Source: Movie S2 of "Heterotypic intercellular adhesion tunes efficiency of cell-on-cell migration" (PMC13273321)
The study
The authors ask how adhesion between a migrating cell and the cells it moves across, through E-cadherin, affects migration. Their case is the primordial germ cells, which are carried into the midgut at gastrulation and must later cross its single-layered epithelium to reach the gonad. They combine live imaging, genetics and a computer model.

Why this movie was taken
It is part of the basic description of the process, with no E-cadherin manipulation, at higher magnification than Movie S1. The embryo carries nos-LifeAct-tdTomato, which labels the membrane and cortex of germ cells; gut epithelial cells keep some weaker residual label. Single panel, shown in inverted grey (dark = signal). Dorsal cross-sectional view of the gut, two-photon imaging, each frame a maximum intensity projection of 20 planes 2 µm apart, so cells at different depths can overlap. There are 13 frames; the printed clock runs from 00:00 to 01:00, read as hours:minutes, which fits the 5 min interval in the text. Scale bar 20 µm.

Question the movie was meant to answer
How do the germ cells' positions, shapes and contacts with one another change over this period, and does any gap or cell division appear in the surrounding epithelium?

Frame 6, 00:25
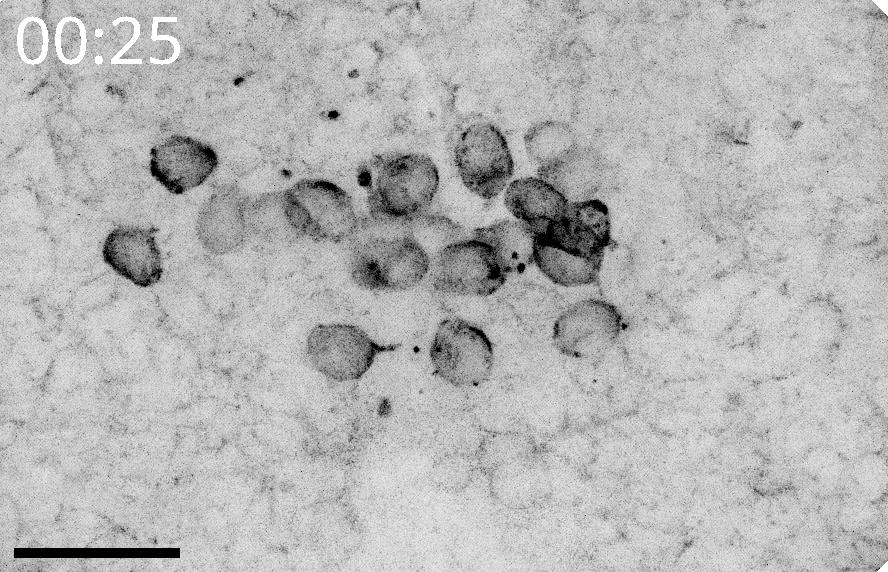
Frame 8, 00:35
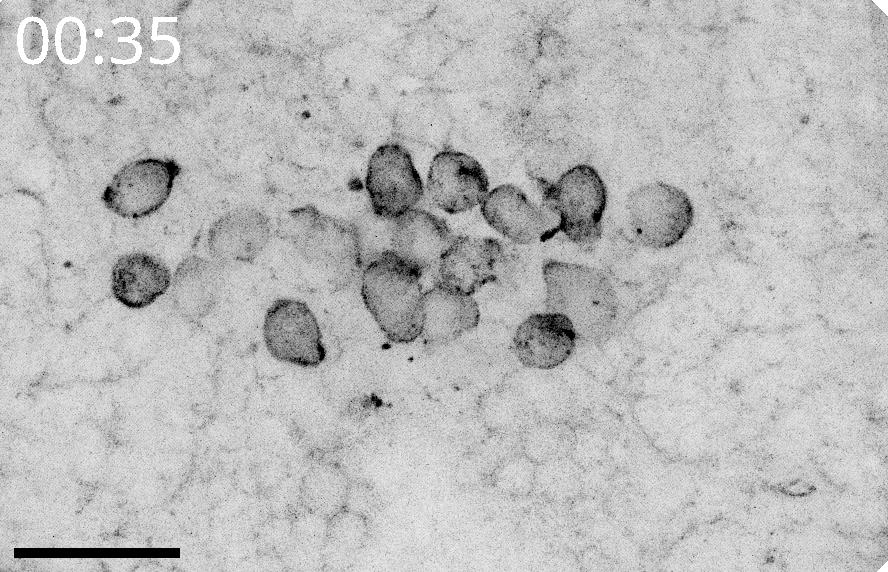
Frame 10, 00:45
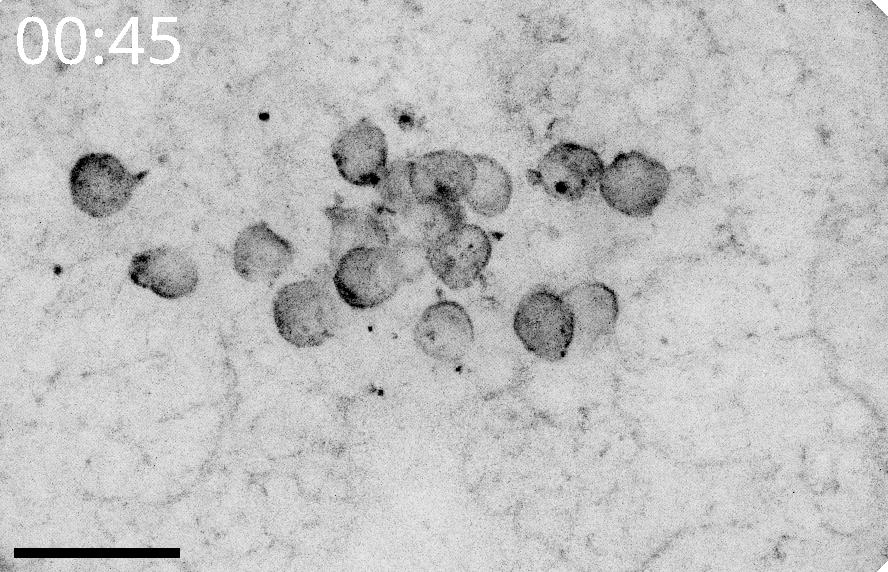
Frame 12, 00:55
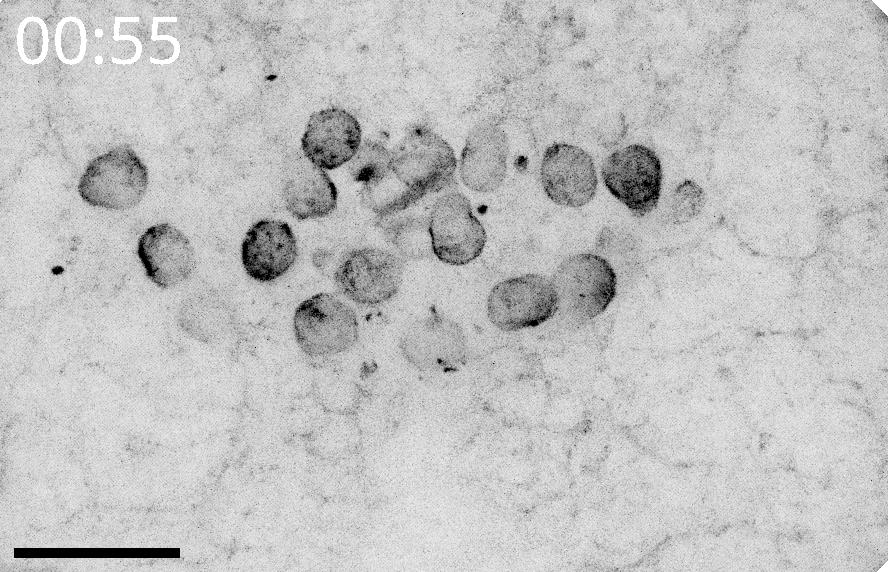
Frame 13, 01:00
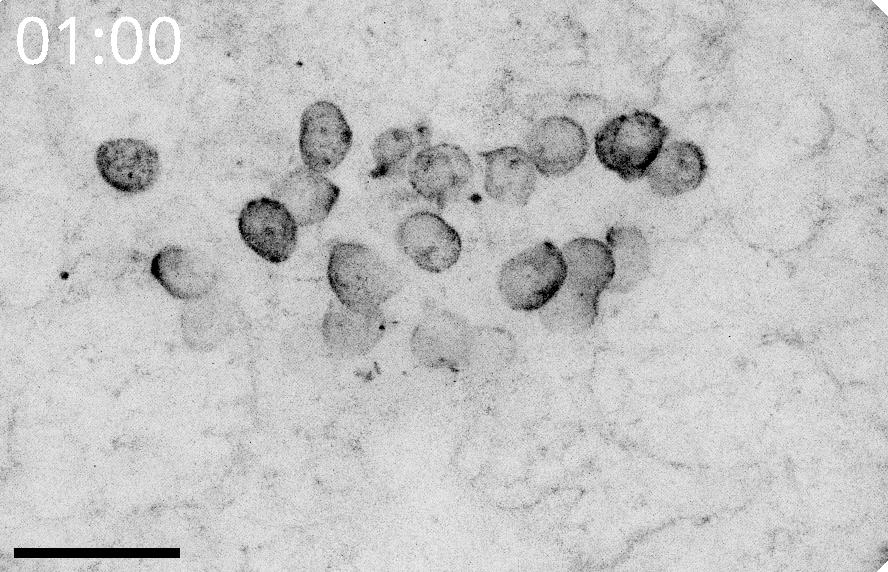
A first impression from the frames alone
An isolated germ cell lengthens its rear tail while the tail tip stays nearly in place, as if anchored to something unlabelled. Seen: at 00:35 the cell has a rear knob and no labelled neighbour in contact. By 00:40 the cell body is roughly 4 µm farther out and the knob has become a rod. The rod's far end lies only about 1-2 µm from the earlier knob. By 00:45 the tip has followed the body, and by 00:50 only a dense edge spot remains. Two free specks shift by less than 2 µm from 00:35 to 00:40, so field drift does not explain the lengthening. Inference: with no germ-cell partner visible, the tail may be a retraction fibre held by the gut epithelium, followed by release (stick-slip). That would be germ cell-to-substrate grip rather than leftover germ cell-to-germ cell adhesion, which is the distinction the E-cadherin study needs.

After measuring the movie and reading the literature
A lone germ cell trails a short tail
One isolated fly germ cell shows a thin rear tail for two frames, but the tail tip moves along with the cell and the tail appears as this cell's body rounds up, so the movie gives no direct sign of a fixed anchor in the gut wall.

What could not be tested comes first. Showing a gut anchor needs the motion of gut tissue at the tail tip, a label for the adhesion, and faster sampling. Residual label beside the tip matches between frames no better than, or barely better than, a flipped-image null, and the other two do not exist for this cell. The claim of an anchor therefore stays unsupported.

The tail itself is real, in one cell. A dense actin knob at 00:30-00:35 becomes a rod at 00:40-00:45 and a rim spot by 00:50, continuous with the cell throughout. It reaches 2.4-2.6 µm beyond the body, then 1.1-1.3 µm.

The fixed tip is not confirmed. Measured the same way in both frames, the tip moves 2.2-2.9 µm outward from 00:35 to 00:40 and 1.8-2.0 µm more by 00:45. A small shift arises only by comparing the knob's centre with the rod's end. In the same interval the body turns from an ellipse into a near circle, its front advancing 2.6 µm and its rear cortex retreating 4.4-4.8 µm, while front-to-tip length changes by only 0.0-0.5 µm. In this cell the rod thus appears mainly because the body withdraws from around the knob.

Two measurements go against a pure rounding account. Over 00:30-00:40 the front-to-tip length does rise by 1.4-1.5 µm. And a second tailed cell in the same movie, seen parting from a germ-cell partner, lengthens by about 1 µm without rounding. So rounding is shown in 1 of 2 measured cells, and modest drag on the rear is possible. What causes that drag, gut wall, unseen germ cell or general friction, is untested. No labelled partner was detected, but the faintest cells might be missed.

Knobbed or tailed cells are also visible in Movies S1 and S3, so the structure is not peculiar to this cell.

The paper's figures and text viewed do not describe tails, but the text already proposes anchoring E-cadherin foci between germ cells and gut cells. PMC7479147 reports rear foci tugged off other germ cells and incorporated into trailing tails, with E-cadherin kept at the rear after detachment. What remains new is the five-frame history of one tail.

Verdict: a real, ordinary rear tail; the stationary tip comes from comparing unlike points; gut anchoring is possible but not shown.

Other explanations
1. Tail gripped by gut epithelium, then released (about 15%). For: tip lags the body centre; 1.4-1.5 µm overall lengthening in frames 7-9; no labelled partner; the paper proposes E-cadherin foci that appear to anchor germ cells to gut cells. Against: the tip moves in every interval of frames 7-10; no release was caught at 5 min spacing. Needed tests that could not be run: local substrate tracking (at the null), E-cadherin label, faster sampling.
2. Tether to a very dim or out-of-stack germ cell (about 10%). For: the second S2 tail arises where two germ cells part. Against: nothing above background beyond the tip, though the faintest cells can escape.
3. Separate fragment overlapping in projection (about 3%). Against: continuous neck, same axis for two frames, knob before and spot after.
4. Tilt in depth changing projected length (about 2% alone). Not testable in a maximum projection.
5. Field drift cannot make a shape change within one cell.

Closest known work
Nearest, opened: PMC7479147. Drosophila germ cells by two-photon imaging: rear cortex contracts into foci that tether cells, then are 'tugged off of other PGCs and incorporated into trailing tails' or snapped off; E-cadherin stays enriched at the rear after detachment. Same: cell type, process, rear focus and tail. Left as new: only five-frame tail kinetics of one isolated cell.
PMC9473612 (opened): spherical fly germ cells driven by rear contractility and cortical flow; passages read describe no tail.
PMC13273321 (source, opened): anchoring E-cadherin foci, no tails.
PMC7588466 (abstract only): zebrafish germ cells, E-cadherin friction on actin flow.
PMC10165398 (abstract only): retraction fibres during rounding of cultured cells.
PMC2557050 (Kunwar 2008): could not be opened.

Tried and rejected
Texture matching for drift: recovered an imposed (-9,5) px shift, but real matches beside the tip sit at the null. Speck tracking: too many candidates and too much rearrangement in 5 min, so the reader's two-speck control is not relied on. Dim-partner search: negative, with controls found in frames 8-10 but not reliably the faintest. Rounding as a general cause of tails: tested on the second S2 cell and rejected there. That cell's frame 5 tip has two candidate projections and depends on threshold (front-to-tip 13.6 µm at threshold 25, 10.4-10.5 at 28-32). Frame 5-6 target segmentations merged with neighbours at low threshold and were discarded.

